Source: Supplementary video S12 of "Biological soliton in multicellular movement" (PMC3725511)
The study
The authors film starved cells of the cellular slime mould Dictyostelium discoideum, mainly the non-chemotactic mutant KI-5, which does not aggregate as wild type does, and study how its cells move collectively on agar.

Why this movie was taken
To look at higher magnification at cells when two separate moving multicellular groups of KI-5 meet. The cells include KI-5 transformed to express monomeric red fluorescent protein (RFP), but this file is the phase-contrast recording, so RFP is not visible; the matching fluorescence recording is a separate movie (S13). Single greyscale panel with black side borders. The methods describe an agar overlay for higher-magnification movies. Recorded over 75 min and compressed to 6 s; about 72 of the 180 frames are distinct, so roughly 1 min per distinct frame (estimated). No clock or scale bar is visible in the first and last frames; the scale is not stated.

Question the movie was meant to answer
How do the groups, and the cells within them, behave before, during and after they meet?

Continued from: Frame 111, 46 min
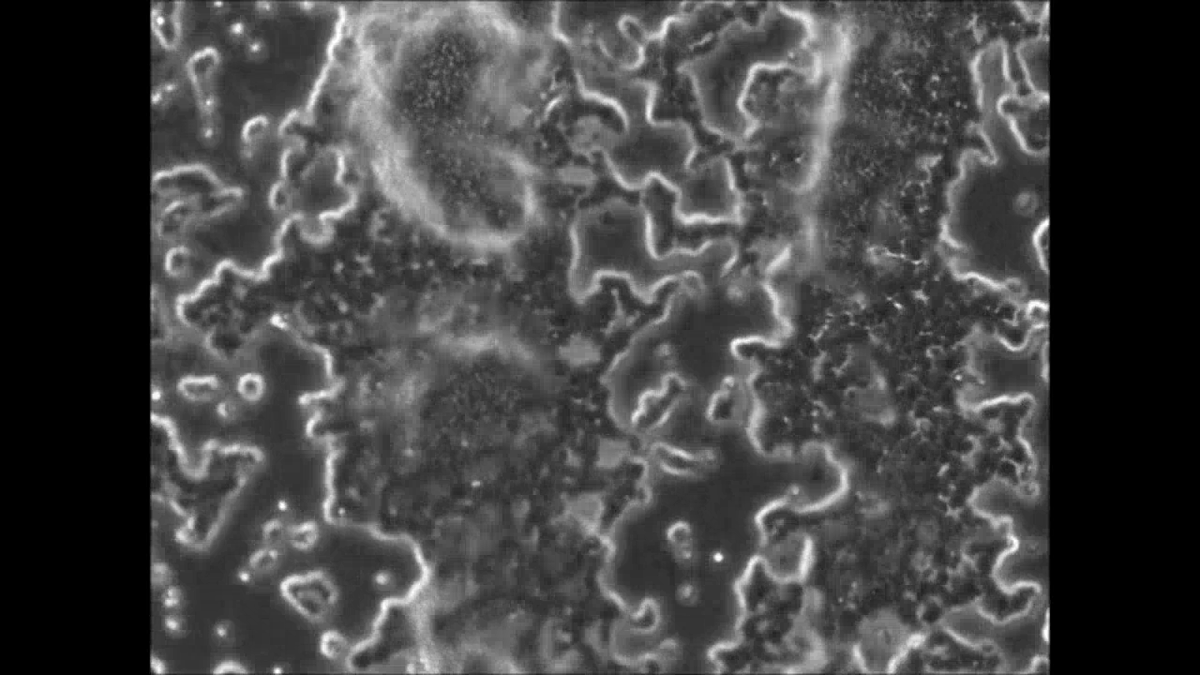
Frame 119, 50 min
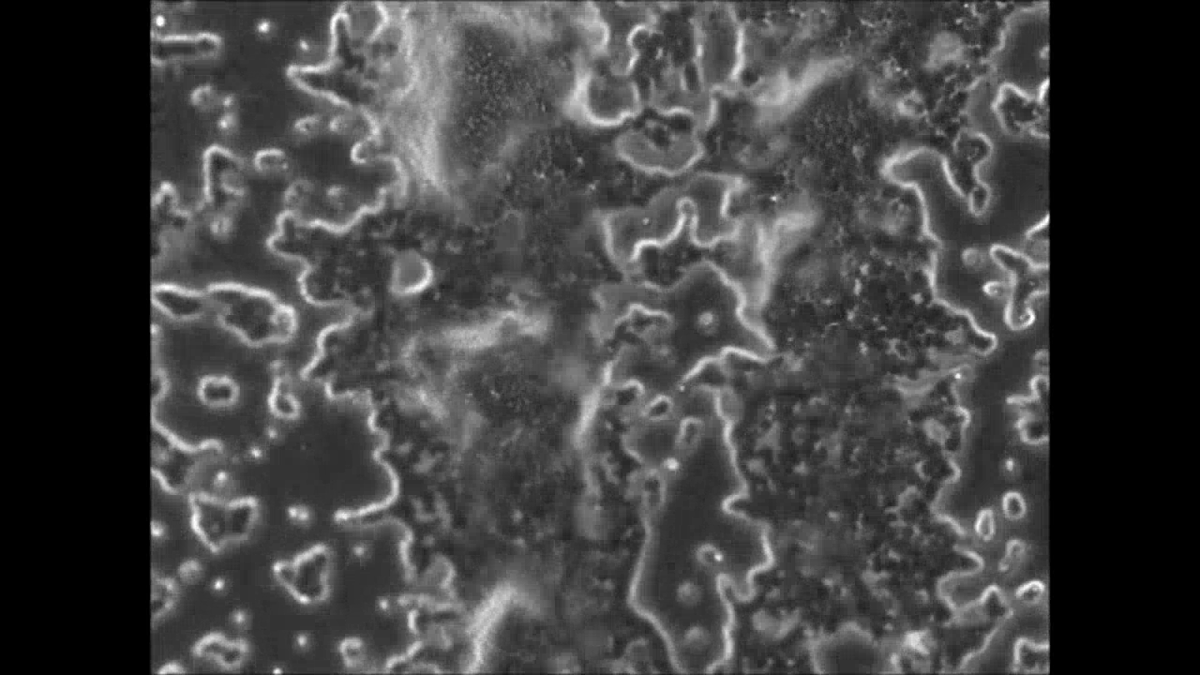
The two KI-5 bands are making first contact through the cells that lay between them. In the upper half of the gap, the bare agar shrinks from broad channels to a few haloed pockets, with nearly continuous cells joining the two fronts. Lower down a bare wedge persists but narrows from both sides. Both rears keep withdrawing, so neither band visibly stalls as the gap closes. The dense bodies have not met, and without RFP the cells at the join cannot be assigned to either side.

The left-hand band's upper heap loses its rounded lower end: its halo opens into a crescent, then the tip merges into the thinner sheet. Piles of cells are therefore fluid, probably spreading as cells crawl down and forward. The right-hand band's long, hazy upper ridge likewise breaks into patches. Behind the left-hand front, a small gap opens by 48 min and becomes rounder, probably where neighbours pulled apart while their surroundings held together.

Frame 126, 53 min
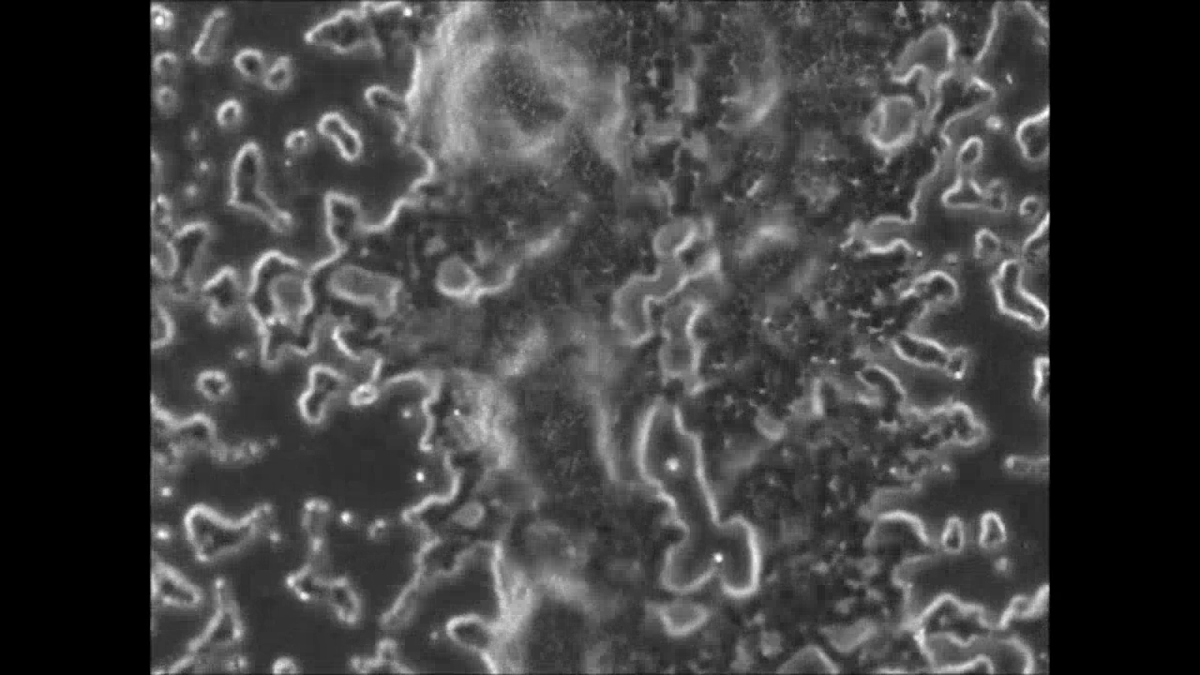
The two KI-5 bands have now met along most of their fronts. In the upper half, the last haloed pockets of bare agar fill until cells form a continuous sheet across the join. At mid-height only small gaps remain. Lower down, cells first bridge the top of the open wedge, then close its lower end by 53 min, trapping a narrowing island of agar. Cells therefore fill space from both sides instead of recoiling on contact.

Neither band visibly stalls: the left-hand heaps shift rightward by a few cell widths, and both rears keep withdrawing, shedding files and islands. This favours continued travel, but merging and passing through cannot yet be separated, because without RFP the cells' origins are hidden.

The left-hand heaps also re-form, the upper one gaining a rounded, ring-like halo and the middle one a squarish outline before its halo weakens. In the right-hand band, a ring-shaped pile stretches and flattens within minutes. Crowding and mutual adhesion probably build these piles, while continued crawling disperses them.

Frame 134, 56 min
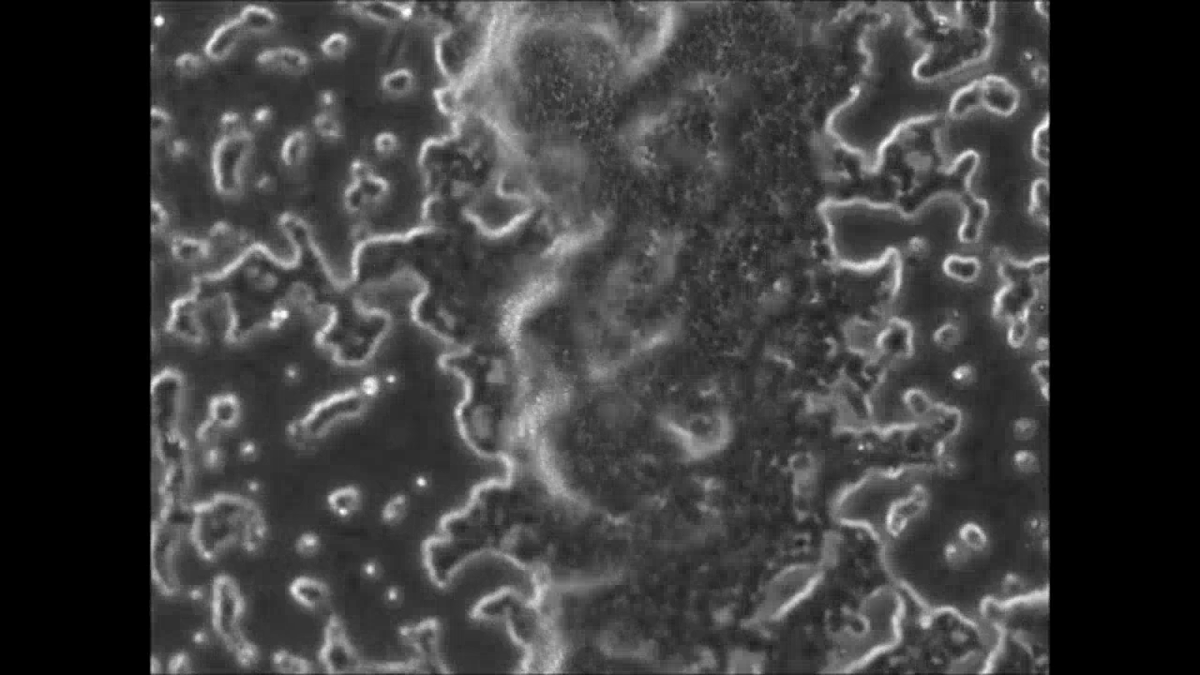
The two KI-5 bands now overlap as one continuous, shrinking mass, because both rears keep moving inward after the fronts have met. The trapped island of agar shrinks to a small ring at 54 min and is gone by 55 min. The other pockets along the join round up and mostly close, leaving one small haloed crescent at 56 min.

The right-hand rear withdraws by many cell widths in its upper half, leaving square-cornered bays and thin files. The left-hand rear also advances and sheds islands. As the mass narrows, the loose cells of the upper right become a fine-grained, tightly packed sheet. The left-hand heaps join into a long, scalloped ridge facing their rear, with a thinner layer trailing behind.

Contact therefore has not stopped either group. Cells are probably crowding into or over one another, but compaction fits both merging and passing through. Two bands separating again would favour passage; a lasting, stationary mass would favour merger.

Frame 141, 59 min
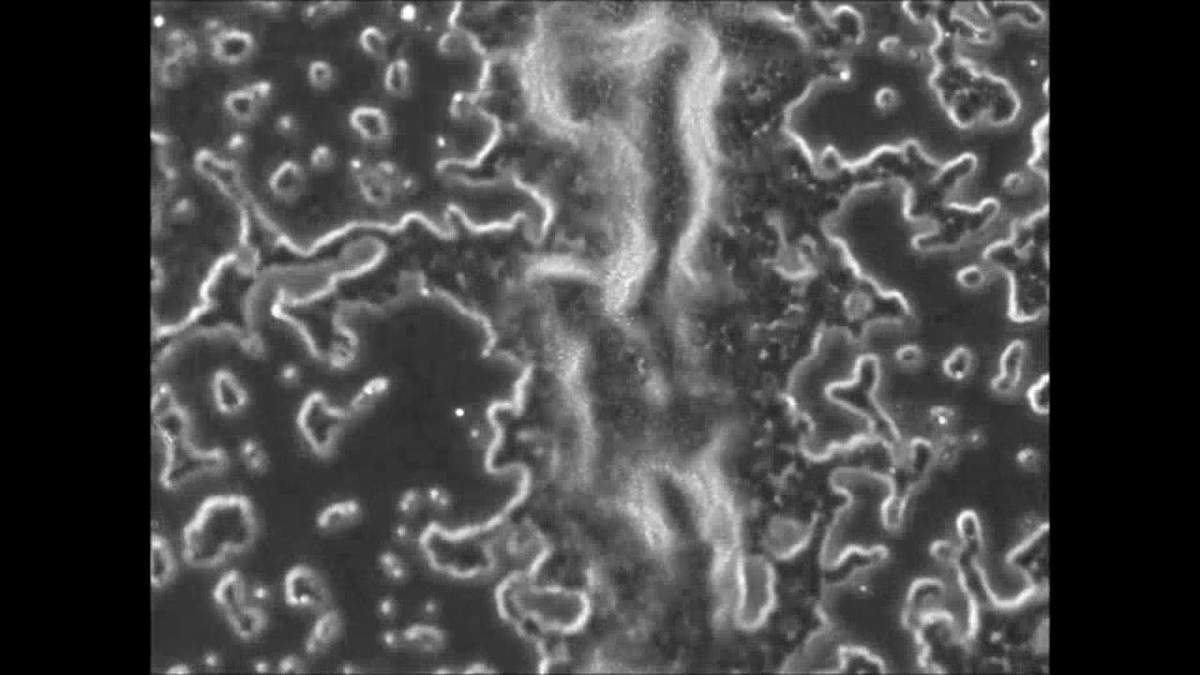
The joined KI-5 mass is being squeezed narrower and is building upward, because cells keep arriving from both sides after contact. The left-hand rear withdraws as a gap in its trailing layer enlarges, then opens into the bare agar behind it, leaving a long file of stragglers. The right-hand rear also retreats inward, its thin layer breaking into bays and loose cells.

Inside the mass, the long scalloped ridge breaks up at mid-height. A crescent-shaped crest appears on the right-hand side by 58 min and lengthens by 59 min alongside the left-hand one, with a darker strip between them. Lower down, an arched heap divides into two limbs. Cells are probably climbing over one another where crowding is greatest, since these hazy crests resemble the earlier piles.

The paired crests could be two groups keeping their identity, folds in one merged pile, or simply the two sloping sides of a single mound whose top lies in the darker strip. In the matching RFP recording (S13), labelled cells are about as dense in that strip as in the crests at 59 min, so it is not an empty groove. No separation is visible yet.

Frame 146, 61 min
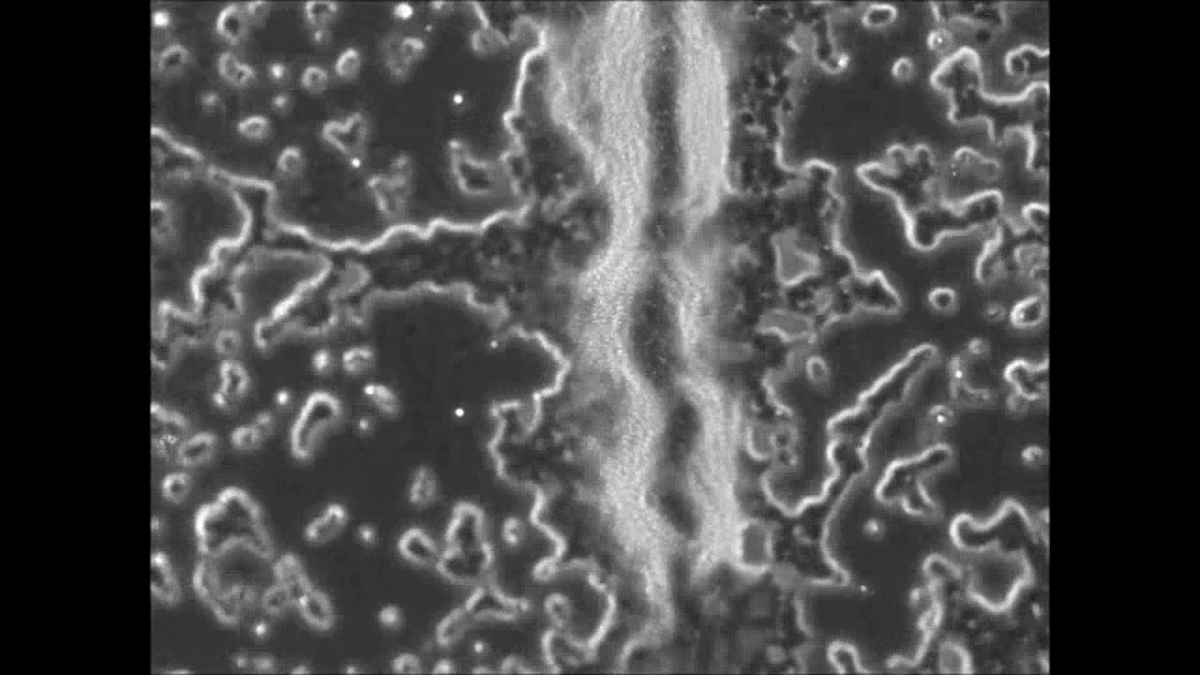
The joined KI-5 mass is piling its crowded cells into one long, raised body along the join. Two bright crests run its length: the short upper pair extends downward as the scattered heaps below are drawn in, the arched heap first rising into a taller loop around a darker centre, then opening at its top so that its limbs become continuous with the crests above. At the upper left, the broad curved heap folds into the left-hand crest. Fine, closely packed cells are visible within both.

Cells are probably still arriving from each side, since the thin outer layers mostly narrow and leave stragglers, including a long file still attached on the left. The dark centre line is full of cells too: in the matching RFP recording (S13) labelled cells are as dense there as in the crests, while the bare agar alongside has almost none. The crests are therefore probably the sloping sides of one fused pile rather than two separate ridges, although phase brightness does not measure height. The bands have not separated, and either side could contain cells from either band, or both.

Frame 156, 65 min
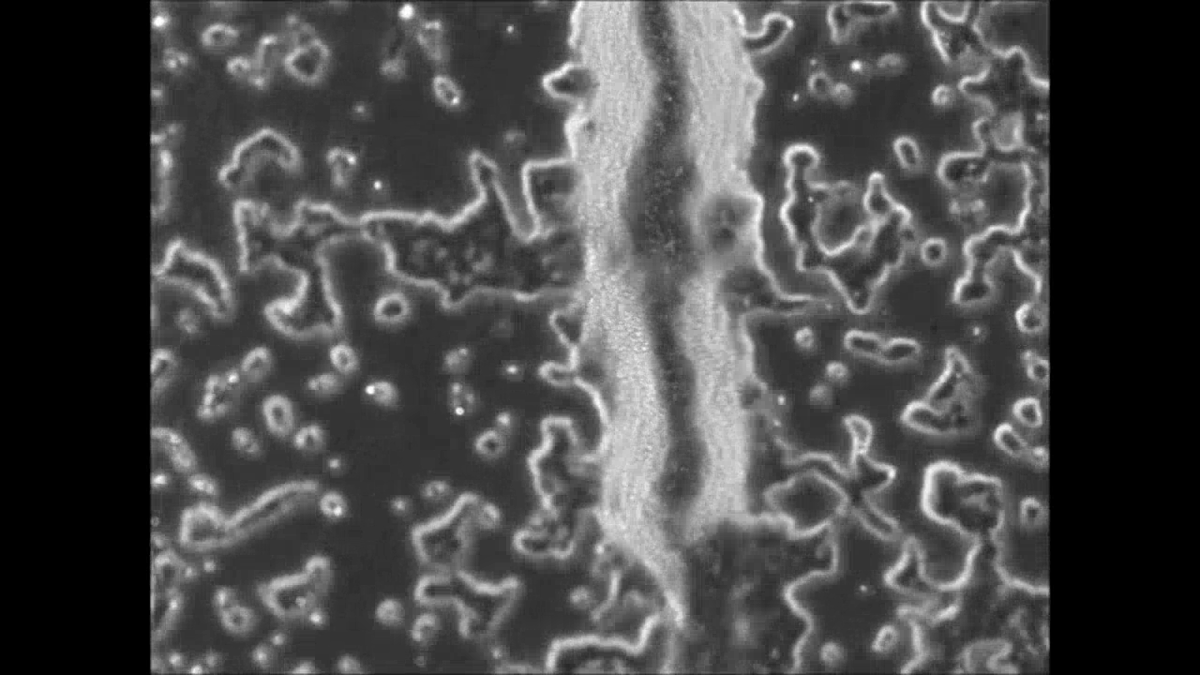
The joined KI-5 mass has drawn most of its trailing cells into the raised body along the join, which now has bare agar directly beside much of its length. From 62 to 64 min the thin outer layers retreat inward, while the body's bright sides extend outward by a few cell widths. Probably, late-arriving cells pile onto it. Outward crawling by cells that have crossed the join could also contribute, but this recording cannot separate these.

The dark centre becomes nearly continuous and widens at mid-height by 65 min, where the right-hand side is thin and broken. Fine texture within it shows packed cells, and in the matching RFP recording (S13) labelled cells remain at least as dense there as in the bright sides, so the widening is not separation. At the lower end the two bright sides join in a U at 63 to 64 min, then that bend opens, leaving a tapering left-hand tail. A rim that closes around the dark centre and reopens is what the edge of a single pile with a broad top would do. The side file persists, attached at its base, and stragglers keep rearranging outside.

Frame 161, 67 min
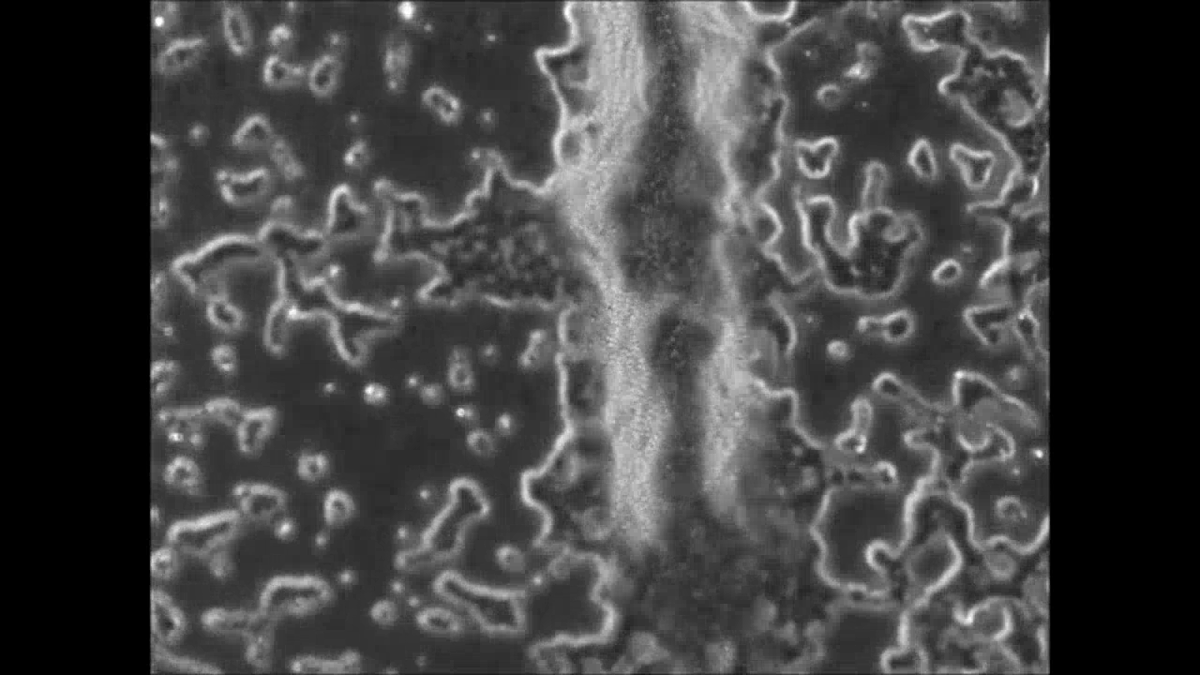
The joined KI-5 mass has stopped shrinking and is spreading outward on both sides. By 67 min a thin layer of loosely packed cells fringes most of its outer sides, its haloed edge lying up to several cell widths beyond the former margin, farthest at the lower right. The two bright bands that mark the pile's sides become narrower and more diffuse. Probably, piled cells are crawling down and out, taking up islands just outside. Both bands crossing and re-emerging would produce this, so passage gains some support, but a merged pile relaxing would look similar in phase contrast.

The dark, cell-filled centre widens at mid-height as it absorbs the hollow in the right-hand side, then an arched crest crosses it just below; the top of the pile is probably broadening and flattening. At the lower end the tapering tail disappears and both bright sides end in one continuous thin sheet, so the bands remain connected. The long left-hand file breaks, its outer part separating while its base broadens into a one-layered-looking patch, showing that stragglers are not simply drawn inward.

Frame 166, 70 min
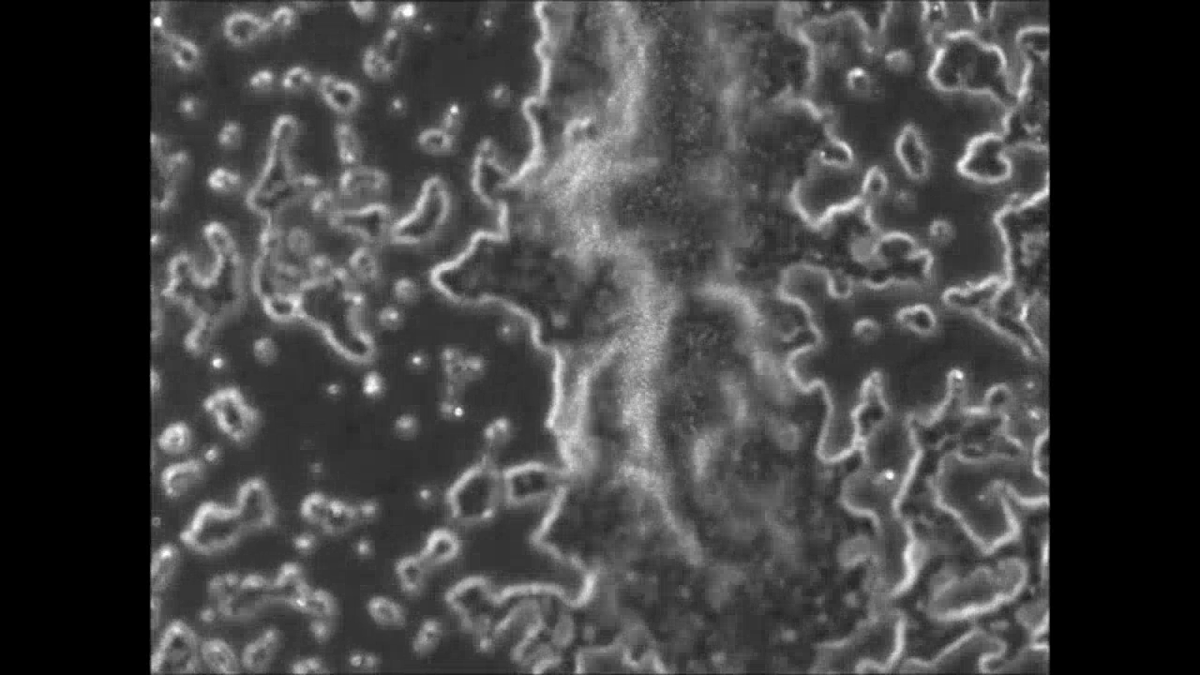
The joined KI-5 mass is flattening and spreading outward on both sides as its raised pile comes apart. The bright right-hand side breaks into faint patches. The left-hand one is interrupted at mid-height at 69 min, then is rejoined along a kinked course by 70 min. Meanwhile the thinner layer widens beyond both, most clearly along the upper left and most of the right side, where it takes in nearby islands. Piled cells are probably crawling down and outward, so the pile now looks like a temporary heap made by crowding.

At the lower left, a narrow heap branches off and runs close to the outer margin, possibly cells crowding behind a new front. Outward travel on both sides fits passage, but relaxation of a merged pile remains possible. Fine-grained cells still fill the dark centre and an arched crest crosses it, so the bands have not separated. The left-hand patch loses its outer cells again, leaving a pointed lobe.

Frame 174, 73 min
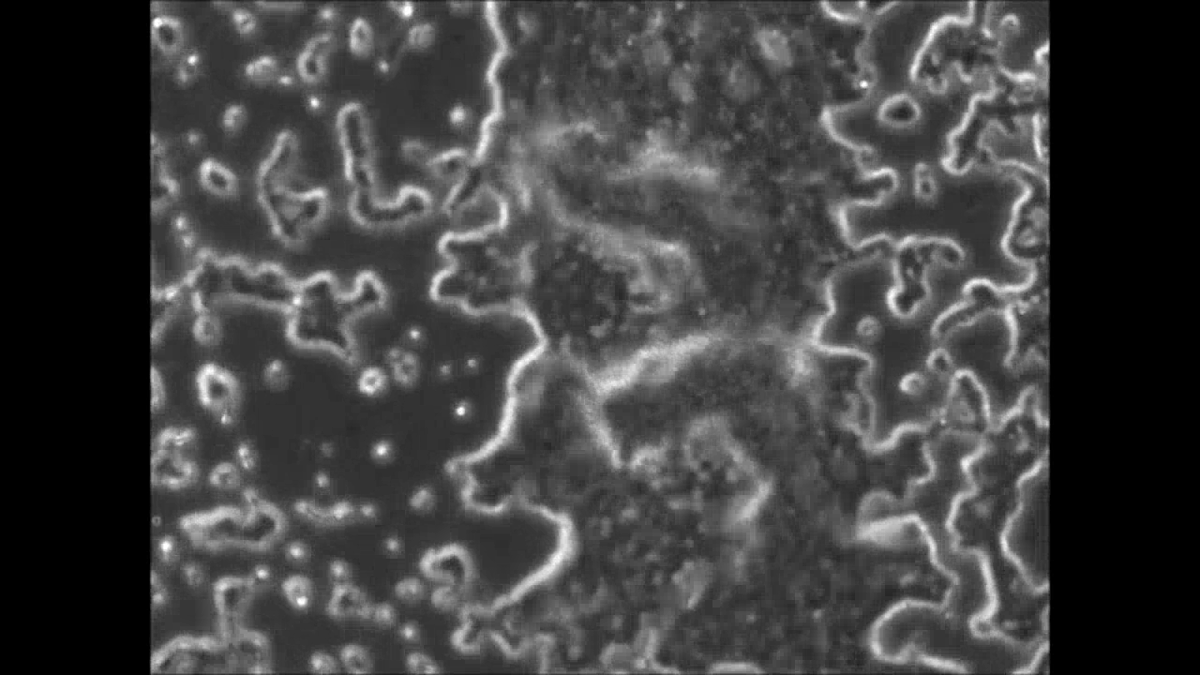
The joined KI-5 mass keeps spreading outward while the pile along the join disappears, leaving a wider, flatter sheet. The bright right-hand side fades by 71 min. The left-hand one bends and breaks, leaving a thick oblique heap by 72 min that stretches by 73 min into a crest running across the sheet toward its right margin. The dark centre loses its identity as the upper sheet changes from fine-grained packing to looser, separately visible cells. Piled cells are probably crawling down into freed space, so the pile was transient crowding rather than a lasting body.

The outer margins advance by several cell widths at the upper left and along much of the right, but a haloed bay opens at the lower left, so spreading is uneven. Islands near the left margin briefly line up toward it, then regroup into rods. Outward movement on both sides still fits passage, but no central gap has opened; in phase contrast alone, relaxation of a merged mass remains possible.

